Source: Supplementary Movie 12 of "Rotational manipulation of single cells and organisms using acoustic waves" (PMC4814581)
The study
The authors build a microfluidic chip in which air microbubbles sit in rectangular cavities along a channel sidewall. A piezoelectric transducer beside the channel makes the bubbles oscillate, and the authors test what this does to particles, cells and living C. elegans.

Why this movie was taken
To test the device on worms in parallel channels, with the inlet and outlet tubing adjusted to limit pressure differences. Worms are sedated with levamisole; strain and stage are not stated for this movie (the text describes mixed-stage wild type). Transmitted light, no fluorescent marker. The opening view shows two channels (Channel 1, Channel 2), each with a row of bubbles and a worm; the closing view is a closer look at one channel with one worm. Labels give the time in seconds and the transducer state; the clock may restart between views. Driving frequency and voltage are not stated. Scale bar 100 µm; channels are 120 µm wide.

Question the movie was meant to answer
How do the worms' position and orientation behave with the transducer on and off?

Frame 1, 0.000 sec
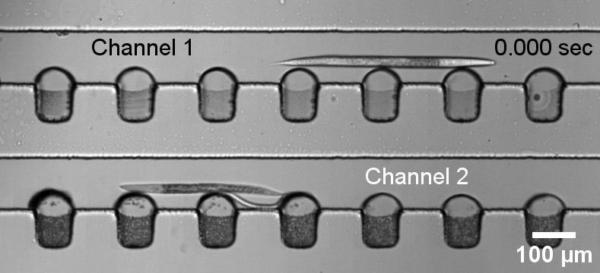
The system is a pair of *C. elegans*, each lying in a liquid-filled channel beside a row of trapped air bubbles. A worm normally swims by alternately contracting dorsal and ventral body-wall muscles, with hydrostatic pressure and an elastic cuticle holding its shape. Levamisole removes that control: in other work it keeps nicotinic acetylcholine receptors on these muscles active, so they contract on both sides and the animal becomes stiff and paralysed. Movement along or around the body axis should therefore come mainly from outside. When driven by sound, the bubble caps bulging into the channel should oscillate, stirring the liquid and exerting forces on nearby bodies. The experiment asks whether these can hold and turn a worm, and whether it stays put once they stop.

Both worms now lie lengthwise just over the bubble caps. The Channel 1 animal is nearly straight, about 520 µm long and spanning three bubbles, a size suggesting a mid-stage larva. Its thin end is probably the tail, and the paler stretch at the blunter end probably the pharynx. The Channel 2 animal is gently bent, with a thin curved strand near one end that I cannot assign with confidence. No transducer state is shown, and one frame cannot reveal motion.

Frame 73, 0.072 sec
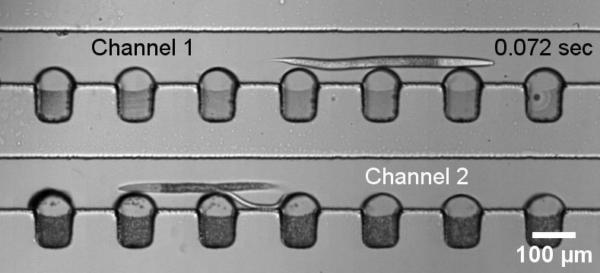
Both sedated worms are probably spinning about their long axes while staying over the same bubbles, which suggests the transducer is on, although no label says so. The Channel 1 worm's tail points away from its bubble at about 0.003, 0.016, 0.030, 0.044, 0.058 and 0.072 s, and between these views the body looks straight, leans its tail toward the bubble and straightens again. This fits a stiff, fixed curve carried around the axis, so the earlier "nearly straight" body was probably a bend seen edge-on. One turn takes about 14 ms, or roughly 70 per second. In other work, worms swim at about 2 Hz with bends travelling along the body; this bend stays in one place, making muscle-driven swimming unlikely.

The tapered end of the Channel 2 worm lifts from its bubble and blurs about every 6 ms, probably swinging out of focus as it rolls even faster. The thin strand stays still, so it is probably not part of the worm. Streaming around the oscillating bubbles probably supplies the torque.

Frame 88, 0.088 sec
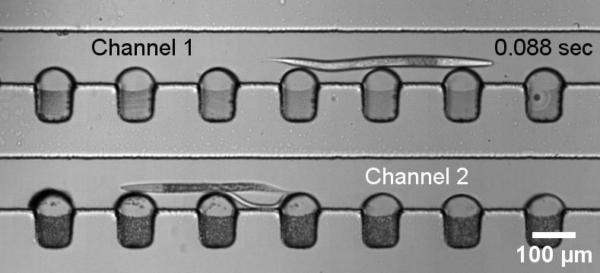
Both stiffened worms are probably still rolling about their long axes at an unchanged rate, far beyond the rate of worm swimming strokes. In Channel 1 the tail points away from its bubble, looks straight near 0.076 s, leans toward the bubble by 0.080 s, straightens near 0.084 s and points away again at 0.086-0.088 s. That is again about 14 ms per turn, roughly 70 per second.

The Channel 2 worm, shorter at about 390 µm, brings its tapered end down at 0.076, 0.082 and 0.088 s, with blurred or raised phases between. This suggests a turn every 6 ms or so, though sampling is too coarse to be sure. The blurring favours rolling through depth over in-plane flapping.

Neither worm slides along its channel. Bubble streaming probably both holds and turns them, with less drag on the smaller body.

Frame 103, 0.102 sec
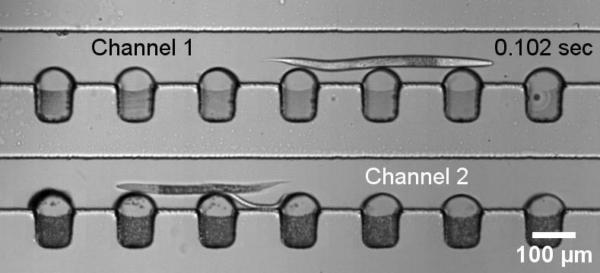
Both stiffened worms keep rolling in place at nearly steady rates, as expected when the liquid's viscous drag balances a constant outside torque. In Channel 1 the tail starts pointing away from its bubble, straightens near 0.092 s, leans toward the bubble at 0.094-0.096 s, is almost straight at 0.100 s and points away again at 0.102 s. That is one turn in about 14 ms, matching the earlier turns.

The Channel 2 worm's tapered end is raised at 0.090, 0.096 and 0.102 s and lowered between, supporting the 6 ms turn, although a faster spin could give the same pattern.

In both animals, a pale, pharynx-like stretch meets the darker gut near the blunter end, so they probably face opposite ways along their channels. Both still roll without sliding, so neither trapping nor rotation seems to depend on which way the head points.

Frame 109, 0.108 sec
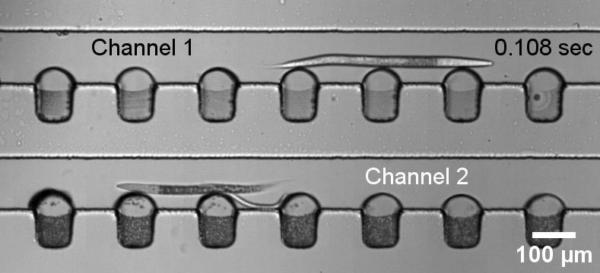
Both stiffened worms continue to roll at about their earlier rates, and the Channel 1 animal now gives the clearest sign that its body turns as one rigid piece. Its tail points away from the bubble at 0.102-0.104 s, the body looks nearly straight at 0.106 s, and by 0.108 s the same posterior bend is close to a mirror image, with the tail leaning toward the bubble. A fixed curve viewed half a turn later should look like this, and 6 ms fits a turn of about 14 ms.

The Channel 2 worm's tapered end is raised at 0.102 s, lowered at 0.104-0.106 s and raised again, faint, at 0.108 s, again matching 6 ms. Smaller size alone may not explain its faster spin, as I suggested earlier, because a shorter body also catches less streaming torque. Stronger local streaming or a less bent body could contribute. Neither worm travels along its channel.

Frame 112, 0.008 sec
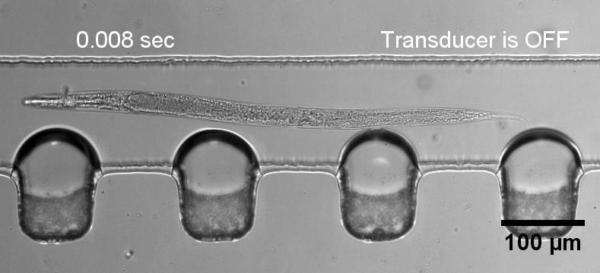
This sedated worm is in its resting state, a baseline with no acoustic driving. It lies in the liquid at a slight slant, its mid-posterior body just over one bubble cap and its head tens of micrometres clear of another, so nothing appears to be pulling the whole body down onto the bubbles. One frame cannot prove stillness.

The narrow front end carries a bright central line, probably the mouth cavity and pharyngeal lumen. About 120 µm back the pharynx gives way to the granular gut, and the rear tapers to a fine tail. At about 600 µm, the animal is probably around L4. It is longer than either earlier worm, so it may be a different individual. Its shallow S-curve, probably held by levamisole-contracted muscle, should serve as a marker if it rolls.

Before the cut, the Channel 2 tapered end dropped again at 0.110 s while the Channel 1 tail still leaned toward its bubble, so rolling continued.

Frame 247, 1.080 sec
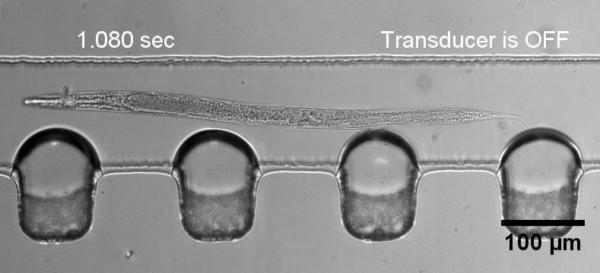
The sedated worm stays in its resting state with the transducer off, neither rolling nor sliding along the channel over about 1.07 s. Its shallow S-curve, the boundary between pharynx and gut, and the pattern of gut granules all keep their places to within a fraction of a micrometre. The granules show better than the curve alone that the body does not turn about its axis. The small dark projection beside the front of the pharynx also stays put, but it could be debris lying in the channel, so it says little about the worm.

In other work, an unsedated worm swimming at about 2 Hz would complete roughly two strokes in this time, so the absence of bending fits levamisole paralysis. Only the whip-like tail tip may look slightly more curved toward its bubble after the first view. With the body still, this is more likely faint local flow or focus than muscle. The near-identical position along the channel suggests that little net flow carries the worm, as the balanced tubing was meant to ensure. Any roll that begins once the sound is on could then be credited to the bubbles.

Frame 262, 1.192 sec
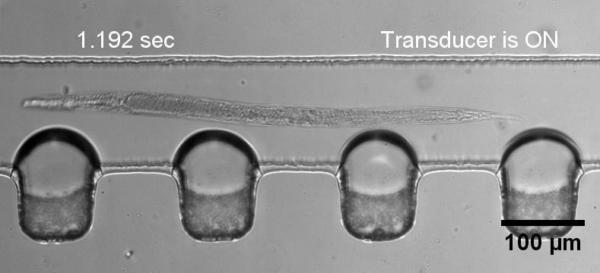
The sedated worm has just started to move under the acoustic drive, probably the first part of a roll about its long axis. It lies unchanged through 1.160 s and still looks the same at 1.176 s, when the label first reads ON. By 1.192 s the pharyngeal lumen and gut granules are smeared, the head sits a few micrometres closer to its bubble, the mid-body has lifted slightly off another, and the hooked tail tip looks straighter. The bright glint on a bubble cap dims in the same view, which suggests that the cap has only now begun to oscillate. A fixed S-curve turning through depth would flatten this way. The channel walls stay sharp, so the worm moved or left focus on its own. The response follows switch-on within about 30 ms, and the pharynx-gut boundary keeps its place along the channel, so bubble streaming is a likelier cause than paralysed muscle or net flow.

The small projection stays sharp and in place while the head blurs, so it is probably not attached to the worm. A full turn is not yet shown.

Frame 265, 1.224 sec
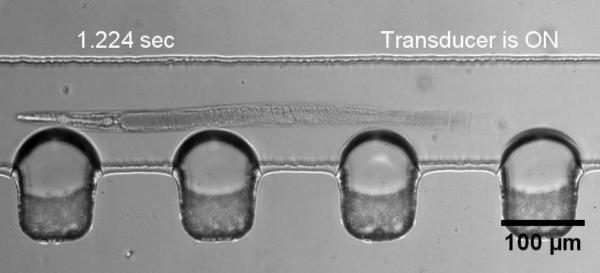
The sedated worm is now drawn onto the bubble row and is rolling about its long axis. Its pharynx-gut boundary drops about 24 µm toward the bubbles in 32 ms, mostly by 1.208 s, while shifting less than 10 µm headward. This sideways capture probably combines acoustic attraction to the bubbles with streaming, since levamisole-stiffened muscle could hardly move the whole front of the body this way.

The mid-body, which sagged toward the bubbles at 1.192 s, now arches away from them, as expected if a rigid curve turns through roughly half a turn. The gut granules are drawn into fine streaks across the body and the off-axis tail smears crosswise, whereas the pharyngeal lumen and terminal bulb, nearer the axis, stay sharp. That pattern favours rolling over bending or sliding. Frames 16 ms apart are too sparse to give a rate.

The small projection stays behind as the head leaves, confirming that it is not attached to the worm.

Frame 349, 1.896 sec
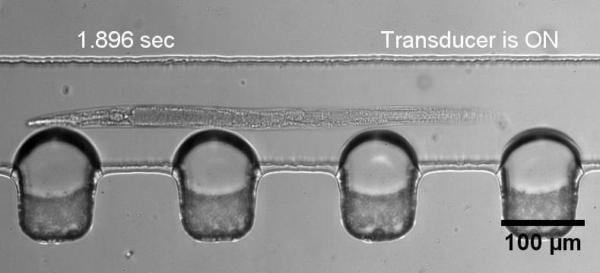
The sedated worm is now held against the bubble row and keeps rolling in place, completing about ten turns. Its fixed S-curve repeats the same order of poses about every 65 ms: arched away from the bubbles with the tail down, nearly edge-on, sagging with the tail lifted, then almost straight with the head tip dipping. The roll runs at nearly 16 turns per second at first and about 15 by the end. With a view every 16 ms, a much faster spin could mimic this, but in a companion movie of the same study an L4 worm takes about 60 ms per turn, so the slow reading is likelier. Head and tail change together, as expected of a stiff body turned by bubble streaming rather than muscle bending.

The arched pose at 1.336 and 1.784 s and the sagging one at 1.560 s are therefore separated by several turns. The crosswise streaking of gut granules fits blur from this roll.

The pharynx and head tip shift by about 10-15 µm within each turn and return, consistent with an off-axis body wobbling as it rolls; only a few micrometres of tailward drift remain. Trapping thus continues for at least 0.67 s without carrying the worm along the channel.

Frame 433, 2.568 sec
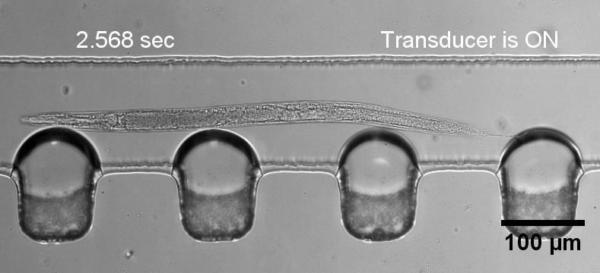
The sedated worm stays trapped over the bubbles, rolls about nine more turns at roughly 14.6 per second, then slows sharply and is almost at rest by 2.568 s. Its stiff curve is arched with the tail down at 2.120 s, close to its mirror image with the mid-body sagging and tail raised at 2.232 s, and nearly straight at 2.456 s. The pharynx-gut boundary shifts by roughly 10-15 µm in step with these poses, without net travel, supporting an off-axis wobble rather than drift. The turn is slightly slower than at the start of this drive, which probably reflects weakening streaming or a small change in how the body sits over the bubbles.

The gut is still streaked at 2.536 s. At 2.552 s the glint on a bubble cap returns, the granules become distinct and the arched, tail-down pose is held, with only a slight further change by 2.568 s. The drive has therefore probably ended already, although the label still reads ON. At this scale, viscous drag should halt the body almost immediately once streaming stops.

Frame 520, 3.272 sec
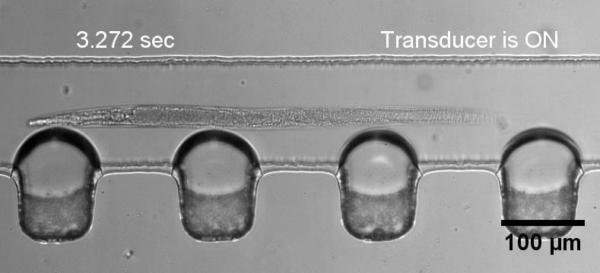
The sedated worm came to rest within tens of milliseconds of the drive stopping, stayed parked for about 0.6 s, and is now rolling again. The label turns OFF at 2.584 s, one or two views after the bubbles had already quietened. A small creep of the gut granules fades by about 2.6 s, and from then to 3.208 s the arched body, lowered tail and terminal bulb of the pharynx keep the same position. With viscous drag dominating, the body should barely coast, and levamisole-stiffened muscle leaves it no way to right itself. It neither returns to its starting pose nor leaves the bubbles: the mid-body, which sagged before switch-on, now rests arched away, so the worm kept a new angle about its axis.

Motion returns at 3.224 s, in the same view as the ON label. The tail lifts by 3.256 s, and by 3.272 s the body looks almost straight, the head tip leans toward its bubble and the rear gut is streaked crosswise. This is the pose order of the first drive, so the worm turns the same way again. The pharynx-gut boundary moves only about 10 µm tailward, within the earlier wobble, so rotation restarts without clear transport along the channel.

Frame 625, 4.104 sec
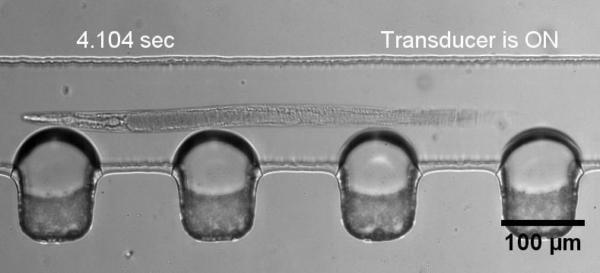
The sedated worm stays trapped over the bubbles and keeps rolling through this second drive period, showing that the bubbles can hold and turn the same paralysed animal again after a pause. It makes about eleven or twelve turns here, at just over 14 per second at first and about 13.5 by the end. At 3.400 s its mid-body sags and its tail lifts; at 4.104 s the front half of the gut arches away from the bubbles and the tail is level and blurred crosswise. These are two phases of one repeating cycle of about 72 ms.

The roll was already slowing within the first drive and is a little slower again in this one, while the poses stay alike. Weaker bubble oscillation, or a slightly different distance from the bubble caps, could do this; levamisole-stiffened muscle probably plays no part. The pharyngeal lumen and, at 4.104 s, the terminal bulb remain clear, as expected near the roll axis.

The pharynx-gut boundary moves roughly 5-10 µm headward, largely undoing the earlier tailward shift. This supports wobble without transport: bubble streaming turns the body while acoustic trapping probably holds it in place.

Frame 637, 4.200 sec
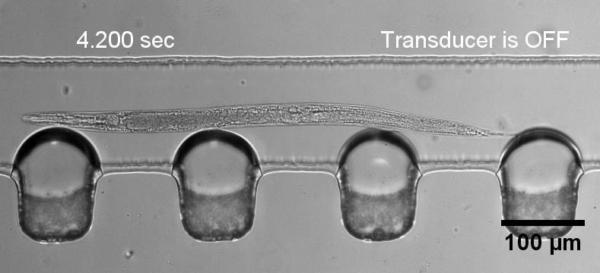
The sedated worm completes its last roll of this drive and then stops, coming to rest still trapped over the bubbles. From a nearly edge-on view at 4.104 s, its tail lifts by 4.120 s, the body straightens with the head tip leaning toward a bubble at 4.136 s, and the tail drops by 4.152 s. These near quarter-turns every 16 ms fit the rate of about 13.5 turns per second in this part of the drive.

The worm is still arched at 4.168 s, and by 4.184 s its gut granules and tail tip are crisp, just as the glint on a bubble cap returns. The OFF label appears only at 4.200 s, one view late. Drag apparently ends the roll within tens of milliseconds, with no visible recoil.

The worm rests arched with its tail lowered, as after the first stop. This may be a favoured orientation over the bubbles, but two stops could match by chance. The pharynx-gut boundary is displaced only a few micrometres, so rotation again leaves the animal in place.

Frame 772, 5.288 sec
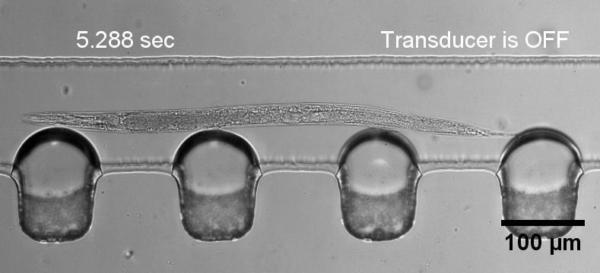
The sedated worm now stays parked for about 1.1 s with the drive off, keeping the position and orientation in which the last roll left it. Its arched mid-body, lowered tail and pharynx-gut boundary hold still to within a few micrometres, with no swimming stroke, sideways escape or drift along the channel. Acoustic force is therefore not needed to keep the animal here: with levamisole-stiffened muscle and little net flow, nothing moves it away. Light contact with the bubble caps could also help, but these frames cannot separate that from still liquid.

Only the front end changes slightly. The head tip grows fainter and the detail inside the pharynx alters, mostly by 4.376 s, while the gut and bubble edges stay sharp. The head probably tilted or settled a little out of focus, or the body turned by a small angle; neither resembles driven rolling. The stillness cannot show whether the worm is healthy, because sedation alone would produce it.

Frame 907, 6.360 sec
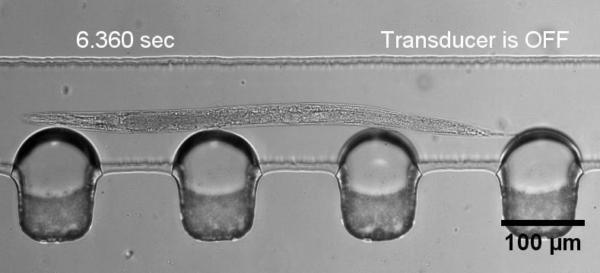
The sedated worm remains parked with the drive off, showing no visible roll, bend or travel for another 1.07 s. This makes about 2.2 s of rest since the last spin stopped. Its arched mid-body, pharynx-gut boundary and tail tip beside the fourth bubble all hold their places, so the orientation left by that spin lasts without acoustic force.

The slight change at the head in the previous interval does not grow. The head tip stays equally faint and in the same place, which favours a brief settling or small tilt over continuing drift or a slow recovery of movement. An unsedated worm swimming at about 2 Hz would have made roughly four strokes since the stop, so the levamisole block evidently still holds. The pharynx shows no clear pumping, but views about 0.18 s apart could miss brief contractions, so whether the animal is unharmed remains untested.

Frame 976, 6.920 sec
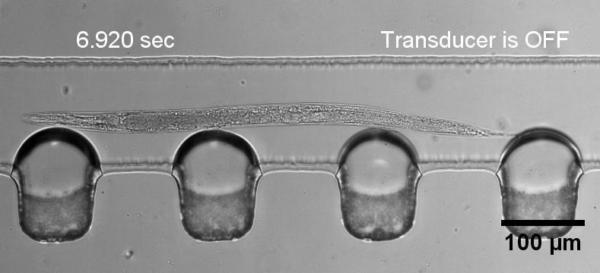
The sedated worm did not visibly change over this 0.56 s with the drive off, so it has now kept the position and angle left by the last spin for about 2.7 s. Its arched mid-body, pharynx-gut boundary and tail tip by the fourth bubble all stay put. The head tip is no fainter than before, which again favours a brief settling over a continuing drift.

The gut granules also hold the same pattern, so even a small roll or a weak local contraction of the body wall would probably have shown. A body this large is hardly disturbed by thermal motion, so with levamisole-stiffened muscle and almost no net flow, nothing is left to turn it and its orientation simply persists. This stillness cannot show whether the worm would recover after the drug is washed out.

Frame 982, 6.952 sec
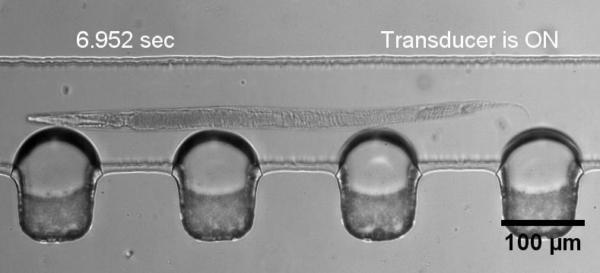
The sedated worm starts rolling again almost as soon as the drive returns, the third such start in this view. At 6.936 s the tail is already smeared and slightly raised, while the mid-body still looks arched. By 6.952 s the mid-body sags, the tail has swung roughly 35 µm away from the bubbles and the gut is streaked crosswise. This near mirror-image pose is what a stiff curve shows after about half a turn. Reaching it within 32 ms fits the roughly 14 turns per second of the earlier drives, and the poses follow the same order.

At the first start, the front of the body was pulled about 24 µm onto the bubbles. Here the pharynx-gut boundary moves only a few micrometres, so the worm was probably already in its trapped position and turns without a capture phase. After more than 2.7 s at rest, it responds without noticeable delay, as expected of passive turning by streaming. The head tip sharpens at once, supporting the earlier idea that it had settled out of focus.

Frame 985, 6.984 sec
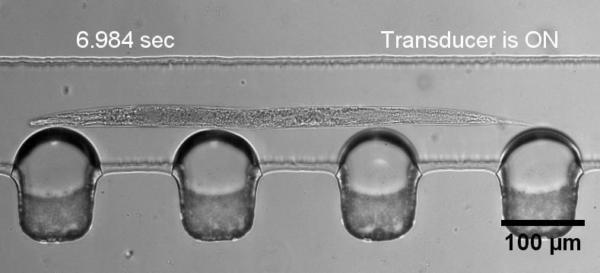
The sedated worm rolls through about another quarter turn and then stops, so this third drive is only a brief pulse. The mid-body sags with the tail raised at 6.952 s; by 6.968 s the body is flattening, with the head tip dipping toward its bubble and the tail blurred out. At 6.984 s the worm is nearly straight along the bubble row, its head tip still dipped and its fine tail reaching level toward the fourth bubble. In earlier drives this was the nearly edge-on pose just before the tail dropped, so the roll appears to have been cut off there, at about three-quarters of a turn from the last resting angle.

The gut's crosswise streaks give way to distinct granules, and the glint on a bubble cap returns. The drive has therefore probably ended, with the ON label lagging. The worm rests in an edge-on view rather than arched with its tail down, which argues against one strongly favoured resting angle and suggests that the moment of switch-off sets it. The pharynx-gut boundary shows no clear travel along the channel.

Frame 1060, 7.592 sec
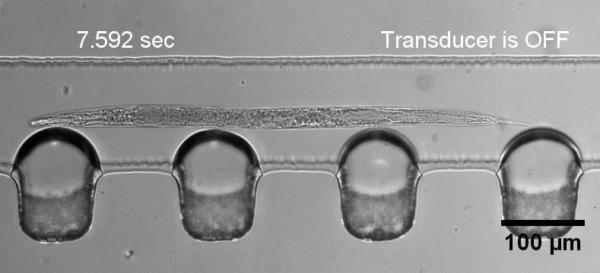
The sedated worm stays parked for about 0.6 s in the nearly straight, edge-on view in which the pulse left it. Its dipped head tip, level tail and straight outline all hold their places, and the label has read OFF since 7.000 s. There is no swimming stroke, and the worm does not return to the arched pose of the two earlier rests.

The third drive therefore acted for only about 50-60 ms and turned the worm by roughly three-quarters of a turn, as expected at about 14 turns per second. A short pulse can thus leave the animal at a new angle about its axis, which sedation and drag then preserve.

This rest is not quite as still as the earlier ones. The granules of the mid-body creep steadily toward the bubbles, by about 0.6 µm over half a second, while the head and tail move less. A roll of about two degrees, or a slight sag of the mid-body, would explain it. Gravity acting on the bent body is a plausible guess, and the evenness of the creep makes a muscle twitch unlikely.

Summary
Levamisole, which in other work causes spastic paralysis through receptors on body-wall muscle (PMC5931475), probably leaves these worms stiff and unable to steer. Oscillating bubbles then move them passively, probably by combining acoustic attraction with streaming torque, and viscous drag stops them when the drive ends. From 0.000 to 0.110 s, two worms roll in place in Channels 1 and 2, roughly once per 14 ms and 6 ms.

In the closer view, one worm lies still until about 1.18 s. Within tens of milliseconds of switch-on, its front is drawn about 24 µm onto the bubbles and its fixed curve starts turning. It makes about 20 turns before stopping near 2.55 s, rests, rolls about 13 more turns from 3.22 to about 4.17 s, then stays parked for 2.7 s. A third drive of about 50-60 ms, starting near 6.93 s, turns it by roughly three-quarters of a turn. The worm stops by 6.984 s, nearly straight with its head tip dipping toward a bubble, and keeps that pose to the end.

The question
With the transducer on, the worm is trapped against the bubbles and rolls about its long axis, wobbling 10-15 µm with little net travel (1.192-2.536, 3.224-4.168 and 6.936-6.968 s). With it off, the worm keeps its position and the angle the last roll left, most clearly from 4.200 to 6.920 s, when it shifts by no more than about 0.1 µm after the first 0.2 s. Comparing 0.008, 2.568 and 7.592 s shows that orientation can be changed and then held.

The movie answers this clearly for position and for on/off control, and well for orientation. The roll repeats about every 63-74 ms. Views 16 ms apart cannot strictly exclude a faster spin, but a companion movie of the same study reports about 60 ms per turn. Labels can be off by one or two views; the glint on a bubble cap marks the drive better. The two-channel view supports trapping and rolling but shows no transducer state.

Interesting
1. The worm's main curve flattens when it turns edge-on, yet the head tip then dips toward the bubble, at that phase of the turns examined and at rest at 7.592 s. The body curve may be dorsoventral while the head bends in another plane, which the finer control of head muscles could allow. Low to moderate confidence; taper or tilt could mimic it. Test with 3D imaging and a body-wall muscle reporter.

2. The worm stopped in similar arched poses at 2.568 and 4.200 s, but edge-on at 6.984 s after a short pulse. Switch-off phase probably sets the angle. Only in the edge-on rest does the mid-body creep steadily, about 0.6 µm in half a second, so not all angles may be equally stable. Moderate confidence for the first point, low for the second. Test with many timed stops, including worms with different curves.

3. Roll speed varies. The worm in the closer view slows from nearly 16 to 14.5 turns per second in the first drive and from 14.2 to 13.5 in the second, while the Channel 1 and 2 worms turn at about 70 and 170. Bubble strength, driving settings, girth or curvature could explain this. Moderate confidence for the slowing, low for the Channel 2 rate, given 2 ms sampling. Test with faster imaging of staged larvae swapped between channels, while measuring bubble oscillation.

